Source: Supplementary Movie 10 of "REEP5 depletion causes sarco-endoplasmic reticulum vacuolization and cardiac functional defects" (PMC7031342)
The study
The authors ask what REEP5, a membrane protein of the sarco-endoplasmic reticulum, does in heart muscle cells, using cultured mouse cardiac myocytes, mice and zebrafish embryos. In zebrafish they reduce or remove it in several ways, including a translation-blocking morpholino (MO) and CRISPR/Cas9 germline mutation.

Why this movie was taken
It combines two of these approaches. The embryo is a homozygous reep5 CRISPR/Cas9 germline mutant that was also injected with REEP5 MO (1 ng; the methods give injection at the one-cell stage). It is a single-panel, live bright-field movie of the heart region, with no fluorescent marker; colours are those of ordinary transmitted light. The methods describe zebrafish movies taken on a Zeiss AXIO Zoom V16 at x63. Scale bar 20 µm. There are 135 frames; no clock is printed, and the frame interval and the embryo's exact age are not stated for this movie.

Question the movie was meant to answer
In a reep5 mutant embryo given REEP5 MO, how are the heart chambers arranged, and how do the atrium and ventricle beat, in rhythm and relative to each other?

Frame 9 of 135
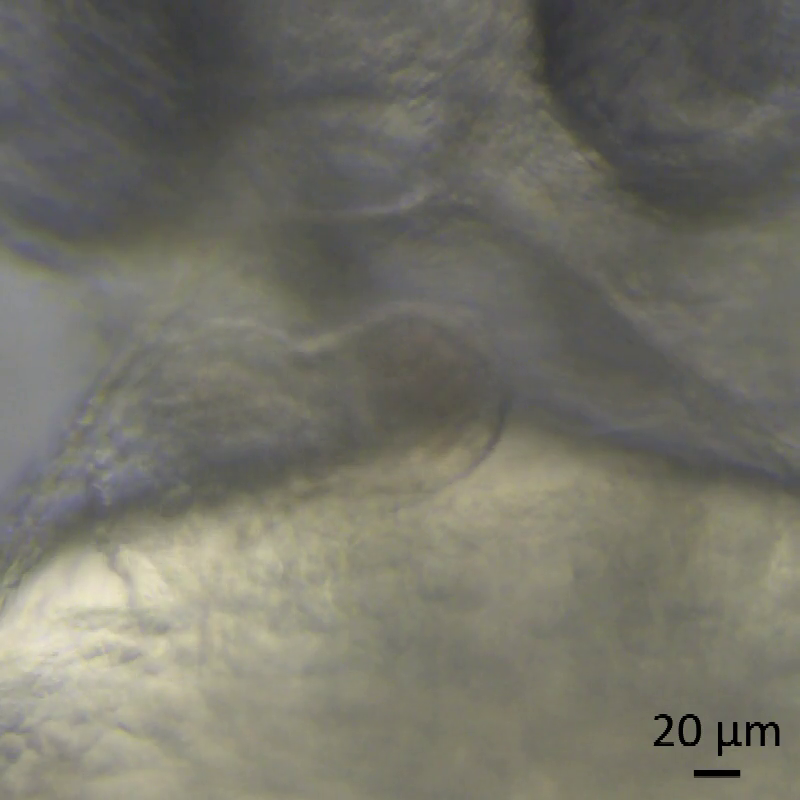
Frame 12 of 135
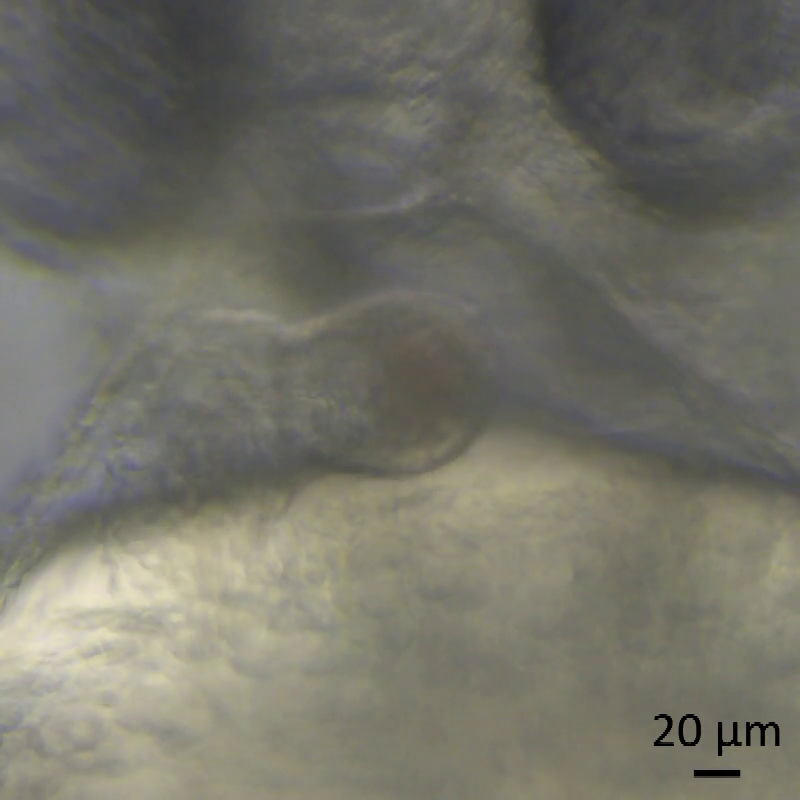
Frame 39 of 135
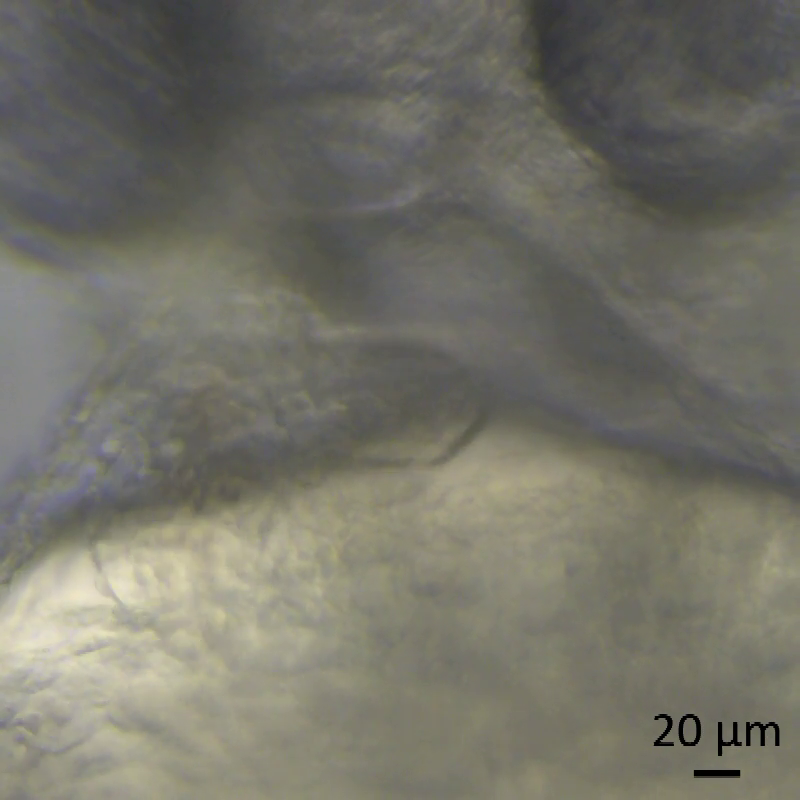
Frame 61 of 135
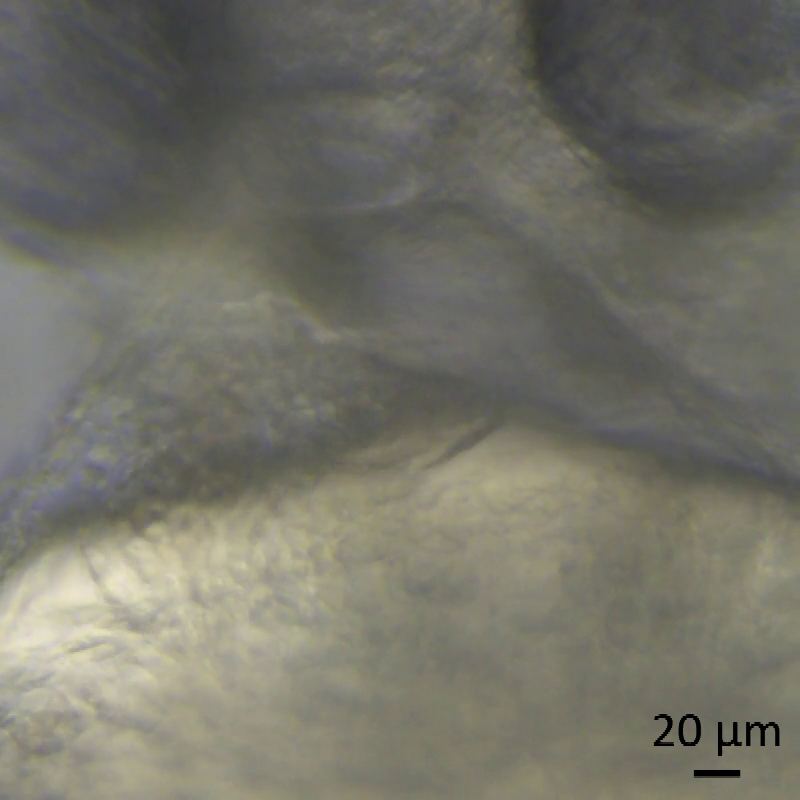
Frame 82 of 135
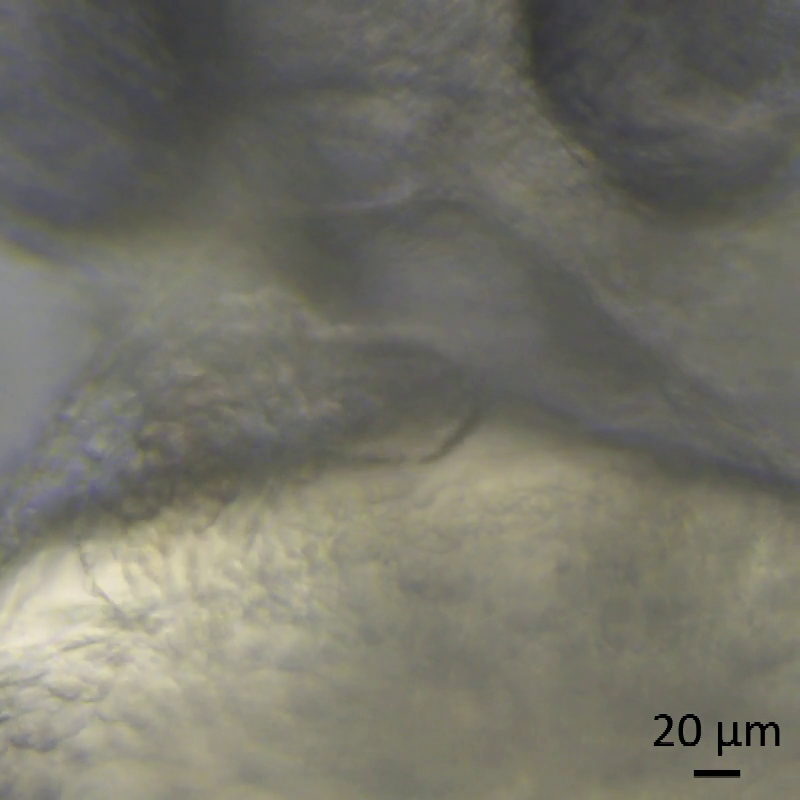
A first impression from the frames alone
A second beat-locked crease at the venous pole, which deepens before the atrioventricular crease. Frames: a thin sinuous line about 40 µm long runs from the yolk margin onto the yolk. It is dark and continuous at frames 8, 9, 20, 62, 73 and 127, one to two frames before peak ventricular filling. It is faint or broken at 1, 12, 23, 43, 66, 85, 96 and 108. The atrioventricular crease does the reverse: it is deep at 85 and 96 and missing or slight at 8, 62 and 73. In frames 35, 46, 69 and 77 the line seems to continue above the yolk margin, so it is probably a fold in a membrane over both, or a vein edge, rather than a yolk wrinkle. Inference: contraction of the inflow or atrial wall pulls on the venous attachment first and on the groove at the end of atrial emptying. The pair could then give a label-free readout of the contraction spreading from venous pole to canal. The notes describe only the groove crease.

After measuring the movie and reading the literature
Yolk-surface line tightens as heart's atrium fills
In one fish embryo, in 12 of 12 heartbeats, a fine line where the heart's inflow meets the yolk was darkest within a frame of the moment the atrium looked fullest of blood, and 1-3 frames before a second crease at the atrium's outlet; what pulls on the line was not tested.

Two things could not be tested: what tissue the line is, and what pulls on it. That needs labelled membranes and faster filming. One test came out against generality: of two comparable movies, one (Movie 9) does not show the order.

The first reader saw two creases beside a beating zebrafish heart, one at the atrioventricular groove and one on the yolk at the venous end that seemed to deepen first. In this embryo that is right. After drift removal, the venous line was strongly locked to the heartbeat (82% of variance, at most 4% at wrong periods), nearby yolk only weakly (19-23% against 9-12%). In 12 of 12 beats it peaked before the atrioventricular crease, by 1-3 frames, mean 1.6. Whole-trace correlation between the creases is weak (0.42 at best).

The proposed cause, contraction pulling first on the venous attachment and then on the groove, is not supported. The line is a lasting, wavy feature that slowly darkens and straightens. About 78% of its darkening is done by phase 0.62, while atrial redness is still rising. It peaks within one frame of atrial redness in 12 of 12 beats (r=0.81 at zero lag), and fades as the atrium empties, when the groove crease appears. I infer a membrane fold or vein edge stretched during filling. The delay then spans end of filling to end of emptying and is not a conduction time.

Some measurements cut against this. At phase 0.85 the atrium has lost about half its redness range, yet the line is still at 0.83; early in filling the line does not move with redness. Inflow contraction may therefore add to the last straightening. Venous strength also follows ventricular redness inversely (r=-0.80 at two frames), so atrial filling and ventricular pull are not separated. Redness is only a proxy, and a beat has fewer than 11 frames. I put stretch during filling or ejection at about 65%.

Movie 4 shows the same order, though its control window is also strongly rhythmic; Movies 1, 3 and 5 gave no comparable view. Nothing can be said about reep5.

In the passages, Figs 7 and 8, movie legends and review file examined, the paper does not mention the line; its Methods were not read in full. The nearest opened paper, PMC3473062, reports contraction starting at the inflow in zebrafish embryos. What is left as new is a small surface marker of ordinary filling and emptying, in one embryo. Interest is low.

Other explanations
1. First reader: inflow or atrial contraction pulls the venous attachment first, so the pair reads out conduction. For: lead in 12 of 12 beats; the line stays strong at 0.80-0.85 as emptying starts; redness half-fall is later toward the canal (0.83 at x=120, 0.94 at x=280), although not monotonic (0.85, 0.84 at x=160, 200; 0.97 at x=80). Against: most darkening occurs during filling, and the line fades during emptying, so the 1.6-frame lag is not a conduction time. About 20% as the main cause; a contribution to the last straightening is open.
2. Refraction or shadow from atrial blood over a static yolk feature. For: contrast tracks redness. Against: waviness and slope (0.23 to 0.70) change too. About 10%.
3. Focus or whole-embryo motion. Controls are only weakly beat-locked, sharpness is not. About 5%.
4. A mutation or MO effect: cannot be judged, as no comparable wild-type view was measured.

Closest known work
Nearest opened: PMC3473062 (at search terms). High-speed video of zebrafish embryos shows contraction starting in the inflow region, continuing in the atrium, then the ventricle, with chamber kymographs. Same: venous-to-ventricle order from video. Differs: it measures chambers. Left as new: only a yolk-surface line that follows atrial filling and alternates with an AV crease, in one embryo.
Source PMC7031342 (opened): chamber areas over time.
Listings only, not opened: PMC7005164 (bright-field label-free heartbeat); PMC12241113 (human atrial reservoir strain as a consequence of annular descent), a mechanistic analogue; PMC5330030 (atrioventricular plane tracking).
Six searches listed no paper on such a line; they see titles and abstracts only.

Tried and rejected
Focus and drift as the cause. Whole-trace cross-correlation as the lag measure: weak, maximum 0.42, so per-beat peaks were used and both are reported. Optical flow on the phase-folded movie: displacements of a few pixels, too feature-dependent to say what pulls on the line. Movie 9 as a replicate: failed. Conduction wave as the main cause: disfavoured, not excluded.

